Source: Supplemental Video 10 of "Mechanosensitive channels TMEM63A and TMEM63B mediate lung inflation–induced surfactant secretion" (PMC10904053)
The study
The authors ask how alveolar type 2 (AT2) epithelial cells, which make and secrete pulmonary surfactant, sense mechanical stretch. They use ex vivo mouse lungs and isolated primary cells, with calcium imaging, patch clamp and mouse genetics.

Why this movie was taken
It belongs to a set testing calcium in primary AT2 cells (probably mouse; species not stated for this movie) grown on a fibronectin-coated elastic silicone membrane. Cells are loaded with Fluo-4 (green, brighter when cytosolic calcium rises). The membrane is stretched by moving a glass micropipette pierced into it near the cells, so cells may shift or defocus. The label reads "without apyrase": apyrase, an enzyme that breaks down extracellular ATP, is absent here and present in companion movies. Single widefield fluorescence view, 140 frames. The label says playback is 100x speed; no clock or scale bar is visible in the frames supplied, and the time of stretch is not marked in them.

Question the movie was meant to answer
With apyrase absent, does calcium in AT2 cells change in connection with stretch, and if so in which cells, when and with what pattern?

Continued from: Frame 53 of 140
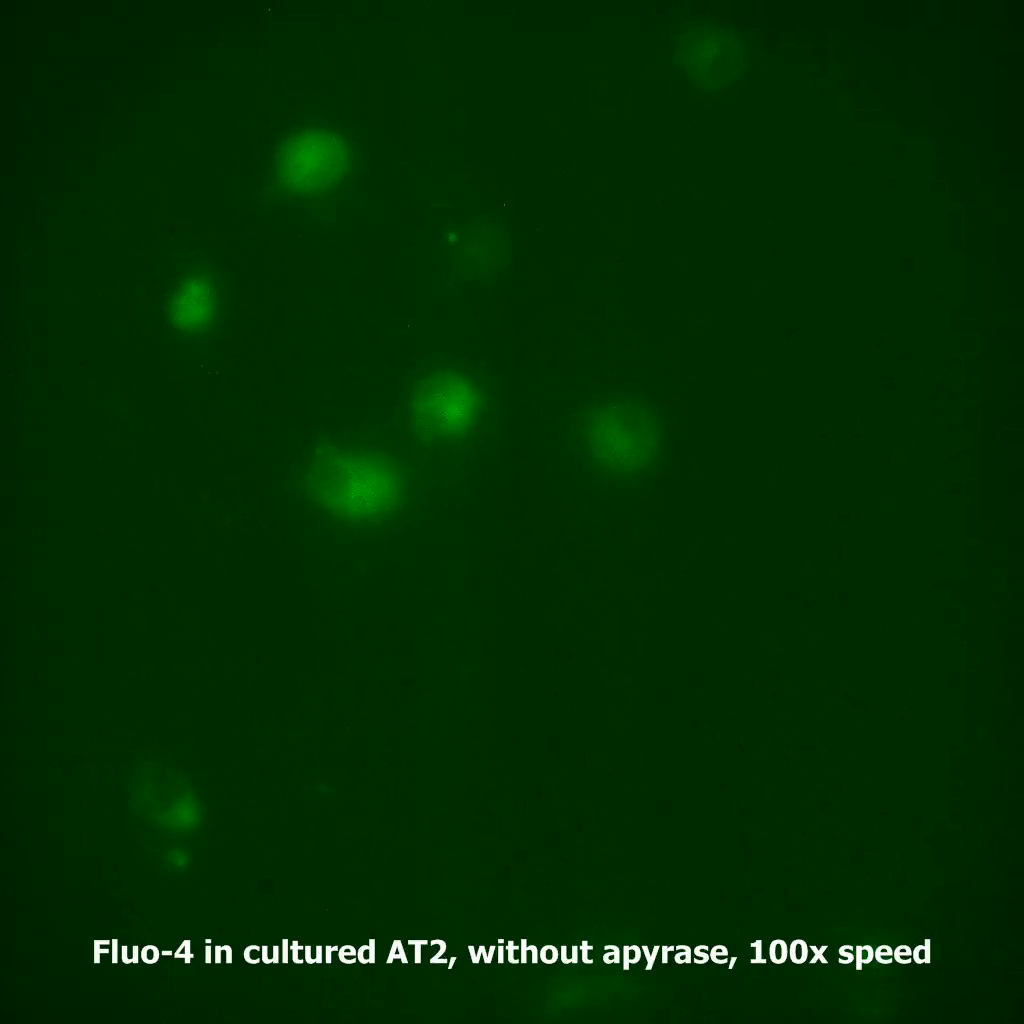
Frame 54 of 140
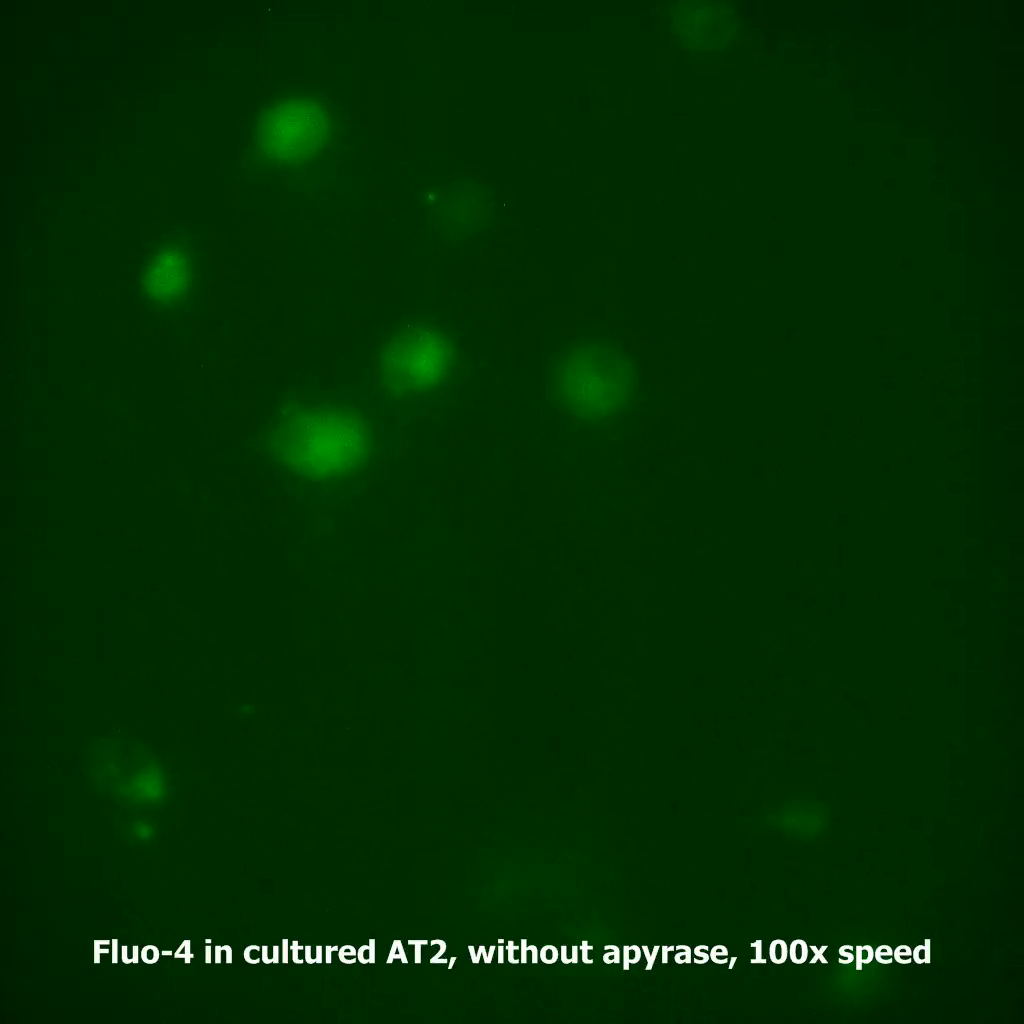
The AT2 cells are released from the latest pull within one frame step, and the lower cell of the central pair now brightens slightly. Its Fluo-4 is about 6-8% above its level at the preceding release and more even, its dim region softened. A small calcium rise is possible, but the change is close to what refocusing on recoil has produced before. The upper cell, which has fired twice, stays at rest, and no other neighbour brightens.

The gap from the central pair to the top cell closes by about 6% and to the faint blur low on the far side, if it is the same cell, by roughly 13%. The pair and the lower-left cell move about 5% apart and about 3-4% away, respectively, so the uneven strain is still largely elastic. The compact far-side cell that appears was probably carried back into view or focus, not switched on.

Unloading therefore evokes no shared calcium rise. There is still no sign of a wave passing from the responsive cell to its neighbours.

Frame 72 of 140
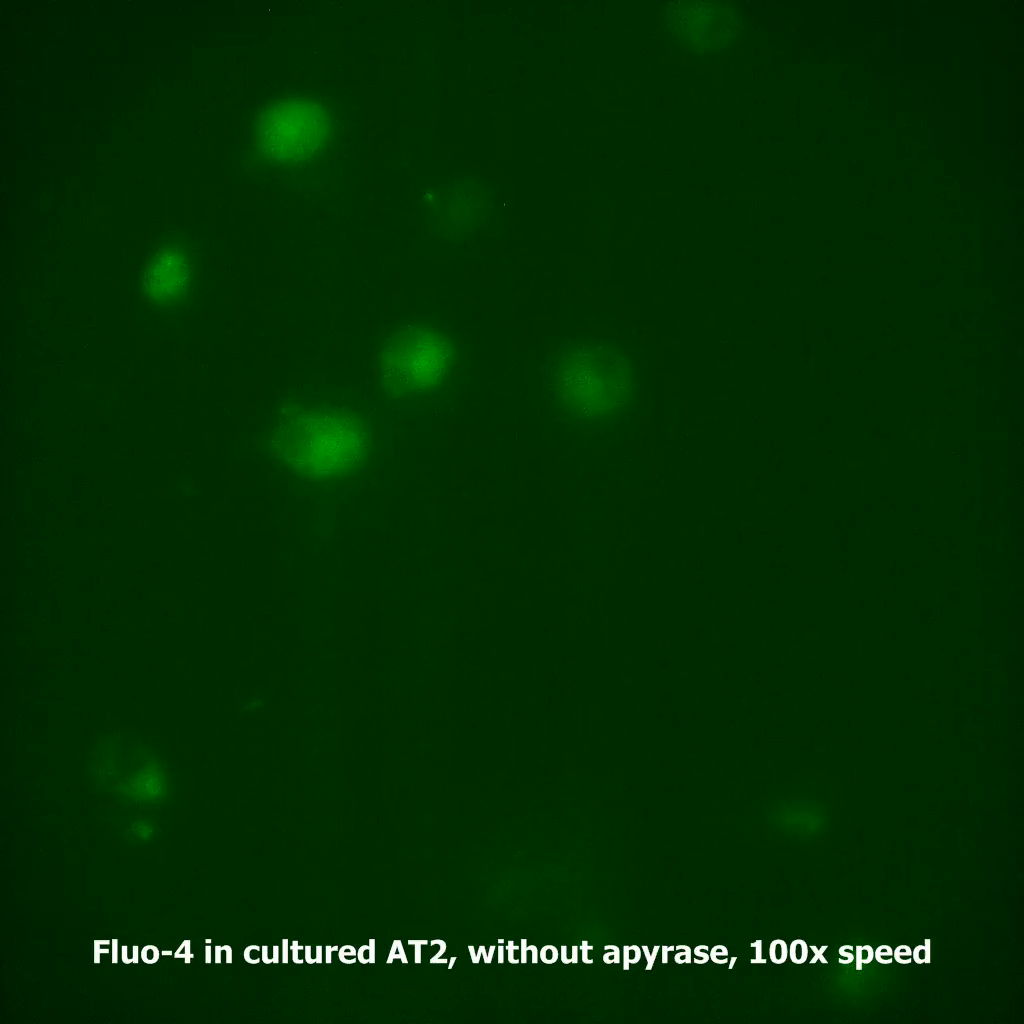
With the AT2 cells back on a relaxed membrane and almost still, several of them now fire calcium transients. The upper cell of the central pair gives the strongest so far at frame 64, about 70% above its resting level, gone by about frame 68. The lower cell, slightly raised at the last release, brightens by roughly a quarter at frame 60 and again, more weakly, at frame 65. The top cell pulses at frames 56, 62 and 71, by about 15-25%, and the dim cell at the field's edge brightens once, also at frame 71. The isolated and left cells only drift down, as bleaching or dye leak could cause, so lamp or focus changes are poor explanations.

The upper cell's pulse follows its last, at frame 51, by 13 frames, so it keeps signalling without pulling. Stretch may have left these cells with a lasting drive, for instance ATP in the medium acting on P2Y2 receptors, or stores primed to release. That cells beyond the first responder are now active fits a diffusible signal, but most pulses are not simultaneous, so each cell seems to keep its own timing.

The sheet has mostly recovered, but the low far-side cell rests well short of its original place.

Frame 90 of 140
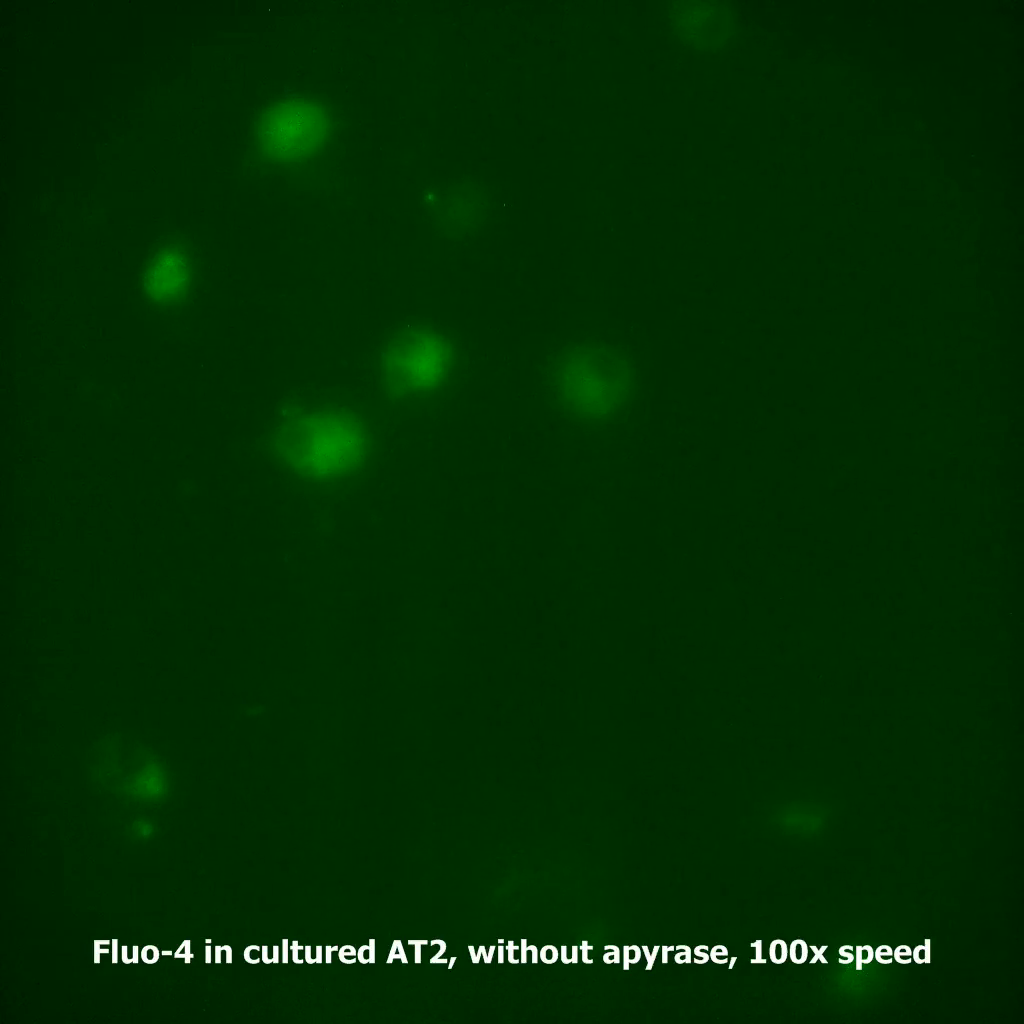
The AT2 cells keep oscillating without any pull, each on its own timing. The upper cell of the central pair fires at frame 75 and again at frames 85-86, each time at least half again above its resting level and back near rest within about three or four frames. With the pulses at 51 and 64, its intervals are now 13, 11 and about 10 frames, a fairly regular rhythm. The top cell brightens at frames 80 and 86, and the lower cell of the pair shows a slower, lower swell around frames 81-83. The cells stay in place, and the left and isolated cells show no pulse, so these are very likely calcium signals.

Repeated bursts of store release through IP3 receptors, cleared and refilled by SERCA, would fit this pattern. In mouse lungs, an IP3-receptor blocker abolished the calcium responses of AT2 cells to hyperinflation [PMC9529882], though entry from outside is equally possible here.

The lower cell does not brighten when its partner peaks at frame 75, so a pulse in one cell does not reliably trigger the next. A shared drive, such as ATP in the medium, could still keep several cells active.

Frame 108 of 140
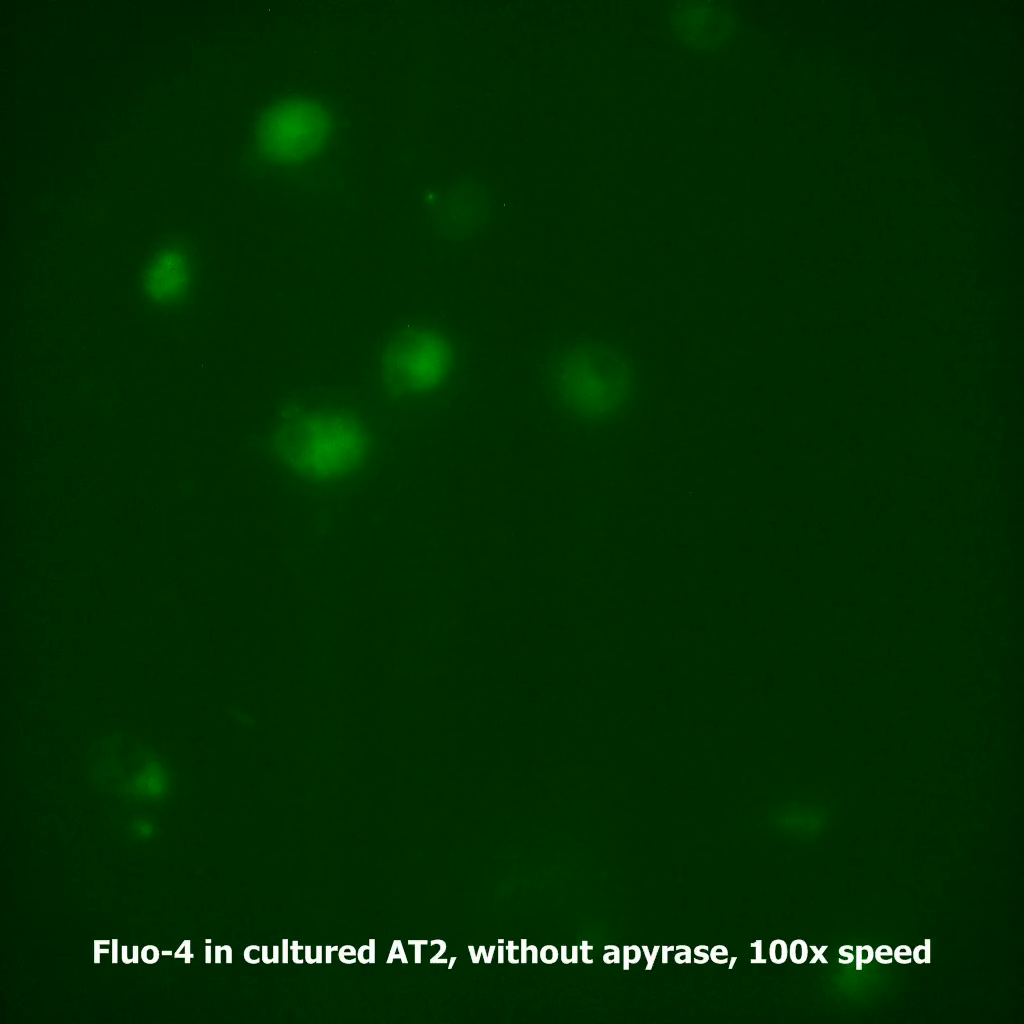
At least three AT2 cells continue to pulse. The upper cell of the central pair fires at frame 97, about half again above rest, and then at frames 104-105, a somewhat weaker and broader pulse that has faded by about frame 108. These come 12 and then about 7 frames apart, so its rhythm is less even than before. The lower cell of the pair brightens at frame 95 and again at frames 103-104, by about 15%, and the top cell at frames 93 and 98, by about 15-20%. The cells stay in place and the left and isolated cells stay level, so this is very likely calcium.

The pair fires almost together at frames 103-105, and two frames apart around 95-97. Such near-coincidence could mean that ATP from one cell reaches the other, or that both answer a shared drive, but it is not constant: at frame 75 the upper cell fired alone.

In AT2 cells, repeated pulses could support surfactant secretion, which is not visible here. The upper cell showed no clear pulse in the 33 frames before stretch and has fired every 7-14 frames since, so stretch probably set it going, though spontaneous onset is not excluded.

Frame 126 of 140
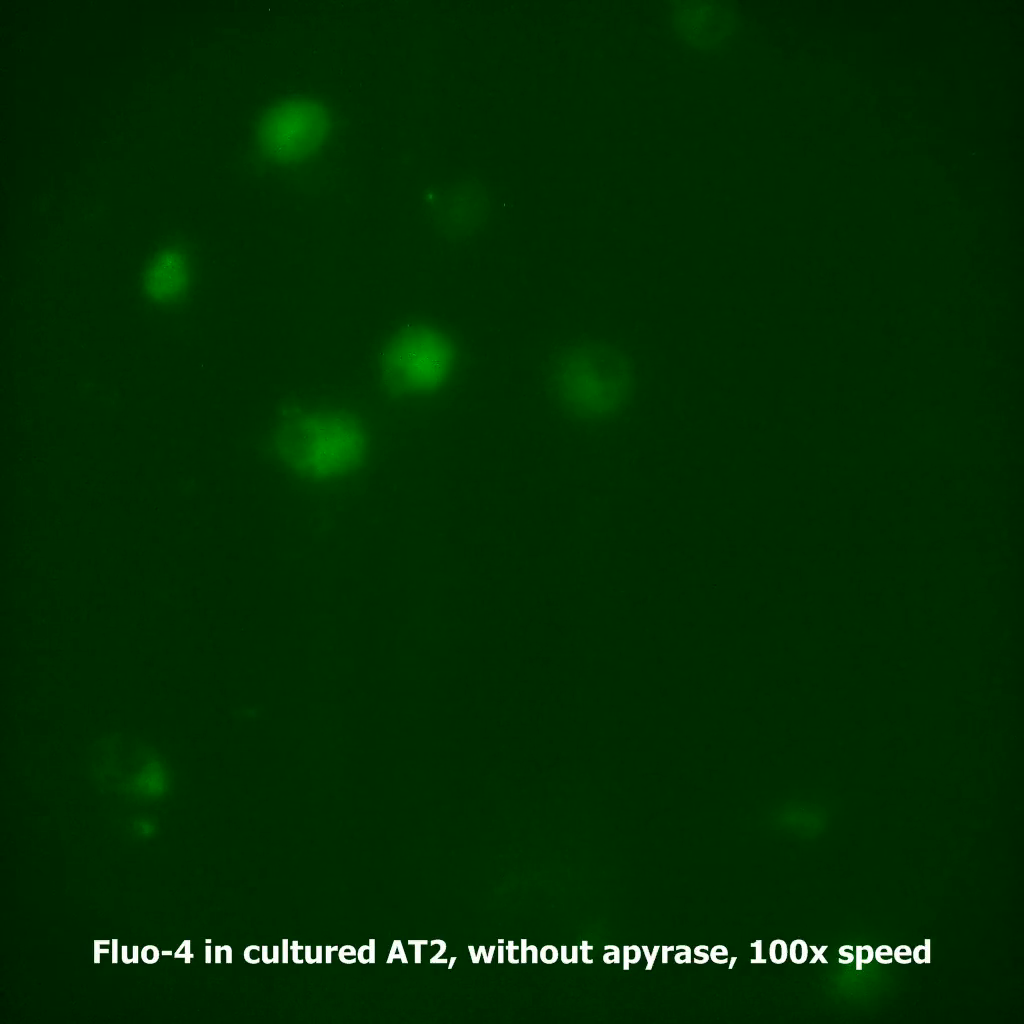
The upper cell of the central pair falls silent for a long interval and then fires again. Its Fluo-4 stays flat at rest from frame 109 to about 121, climbs to a peak at frame 125 and is already falling by frame 126. The gap since the pulse at frames 104-105 is about 20 frames, roughly twice the usual spacing, and no pulse occurs between. The cell therefore skips a beat rather than keeping a strict rhythm: irregular bursts fit better. Slower refilling of stores by SERCA, or a dip in the drive on IP3 receptors, could lengthen the interval, but neither is visible.

The other active AT2 cells continue. The top cell brightens at frames 117-118 and again at frame 123, and the lower cell of the pair at frame 123, each by about 15%. The top and lower cells thus peak together, two frames before the upper cell. A shared signal passing through the medium could do this, but a chance meeting of independent oscillators cannot be excluded.

The left and isolated cells show no pulse. Activity persists long after the pulling, which suggests a lasting effect of stretch but leaves spontaneous firing possible.

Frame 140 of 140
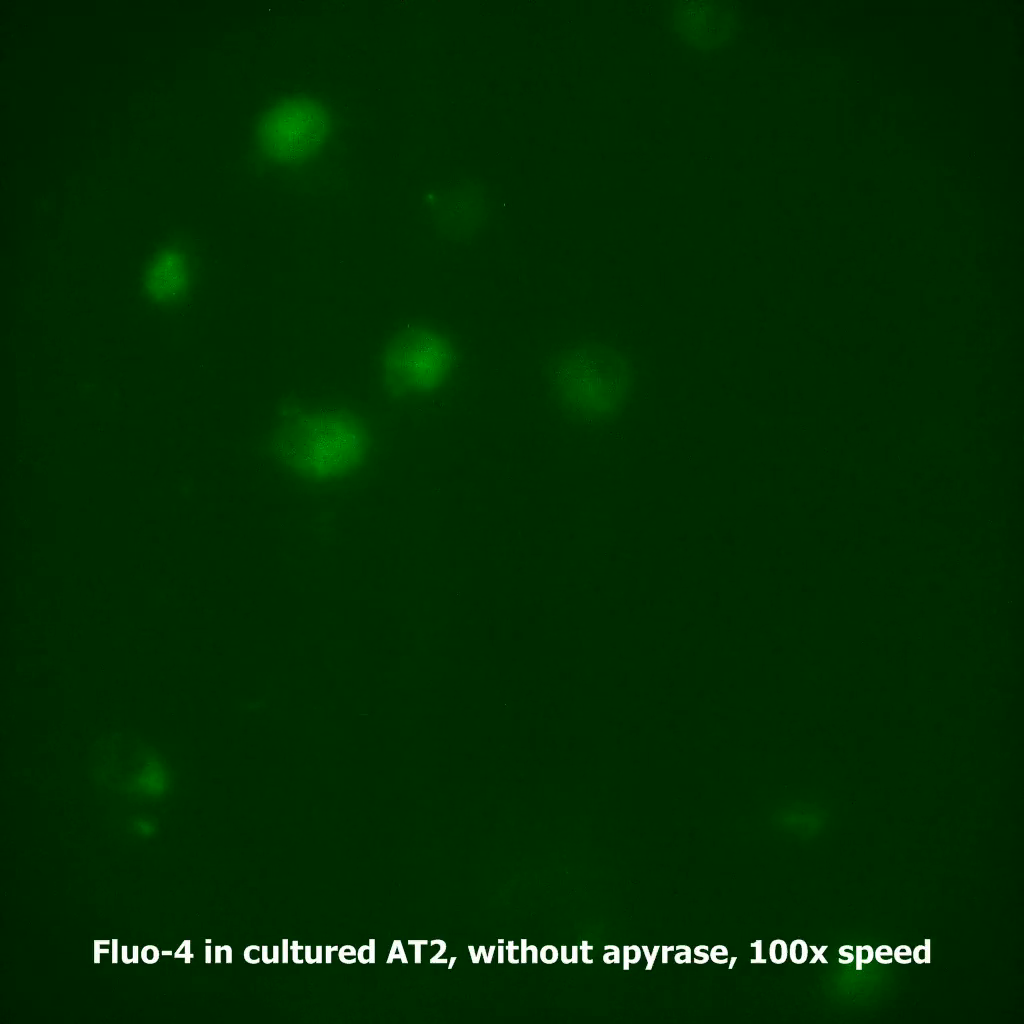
The upper cell of the central pair keeps pulsing almost to the end of the movie. Its Fluo-4 is low from about frame 128 through 132, peaks again across the cell body at frames 135-136 and is back at rest by frame 140. The interval of about 10 frames matches its earlier spacing, so the long gap before frame 125 was one skipped beat rather than a fading drive. The lower cell of the pair also fires, at frame 131, by about 18%, four frames before its partner, while the top cell shows only slight fluctuations. The cells hold their places, so this is very likely calcium. Oscillators within each cell, probably IP3-receptor release alternating with SERCA refilling, fit best.

With apyrase absent, this movie shows no shared rise at each pull. Instead the upper cell fires as the first pull begins and again during a later slow one, and it, its partner and the top cell go on pulsing after stretching ends. ATP left in the medium could sustain this in several cells, but the pulses do not travel as one clear wave. Whether stretch started the pulsing remains likely rather than proven.

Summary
AT2 cells make surfactant and secrete it when cytosolic calcium rises. Stretch can raise calcium through channels, internal stores or, indirectly, released ATP. Here, no cell pulsed clearly through frame 33; Fluo-4 only drifted down by about 10-20%, probably from bleaching or dye leak. From frame 35 to 54 the membrane was pulled and released repeatedly, carrying the attached cells unevenly: some gaps widened by roughly 13-15%, while the central pair drew together by about 3-5%.

The upper cell of the pair began to brighten at frame 35, with the first movement, and peaked at frame 37 nearly half again above its earlier level. It fired again at frame 51, during a slow pull, and then on the still membrane at about frames 64, 75, 85, 97, 104, 125 and 135. The top cell (56, 62, 71, 80, 86, 93, 98, 117, 123) and the lower cell of the pair (60, 65, 82, 95, 104, 123, 131) gave smaller pulses, mostly 10-25%. A dim cell at the field's edge fired once, at 71. Repeated store release through IP3 receptors, refilled by SERCA, would fit, but calcium entry is equally possible.

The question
Without apyrase, calcium does change in connection with stretch, in some cells. One cell responds as the first pull begins, not at every pull, and at least three oscillate after stretching ends, each returning near baseline between pulses. The isolated, left and lower-left cells show no clear pulse after stretch starts. Quiet before and repeated firing after makes stretch the likely trigger, but a short baseline, few cells and no unstretched control cannot exclude spontaneous onset. In two companion movies with apyrase, one with a held stretch and one with cyclic stretch, the cells that could be followed gave no comparable pulses. That fits a role for extracellular ATP, but playback speed, stretch pattern and cells differ, so many cells must be counted under matched conditions.

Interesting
First, the upper cell repeats every 7-14 frames, with one gap of about 20 in which it is flat. In mouse lungs a 15-second hyperinflation likewise sets off AT2 calcium oscillations, which an IP3-receptor blocker abolishes [PMC9529882]. I am sure of the pulses, unsure of their cause. Calcium-free medium, IP3-receptor or SERCA block and a switch to apyrase during oscillation would test it.

Second, the lower cell often fires two to four frames before the upper one (60 and 64, 82 and 85, 95 and 97, 123 and 125, 131 and 135). This could be ATP passing between them, but the upper cell also fires alone at 75, and the lag is not clearly beyond chance. Faster imaging and purinergic blockers would settle it.

Third, the low far-side cell ends displaced by roughly half a cell width, while the upper cells nearly return. Lasting local deformation of the membrane, or cell slippage, may leave unequal residual strain. I am moderately sure; beads embedded in the membrane would map strain cell by cell.

Fourth, the isolated neighbour of the pair loses about half its Fluo-4, against about 30% in the pair. It was already dimming faster before stretch, so stretch damage is not needed; dye leak, faster dye export or a slow focus change could explain it. A ratiometric dye, an impermeant wound marker and focal stacks would separate these.

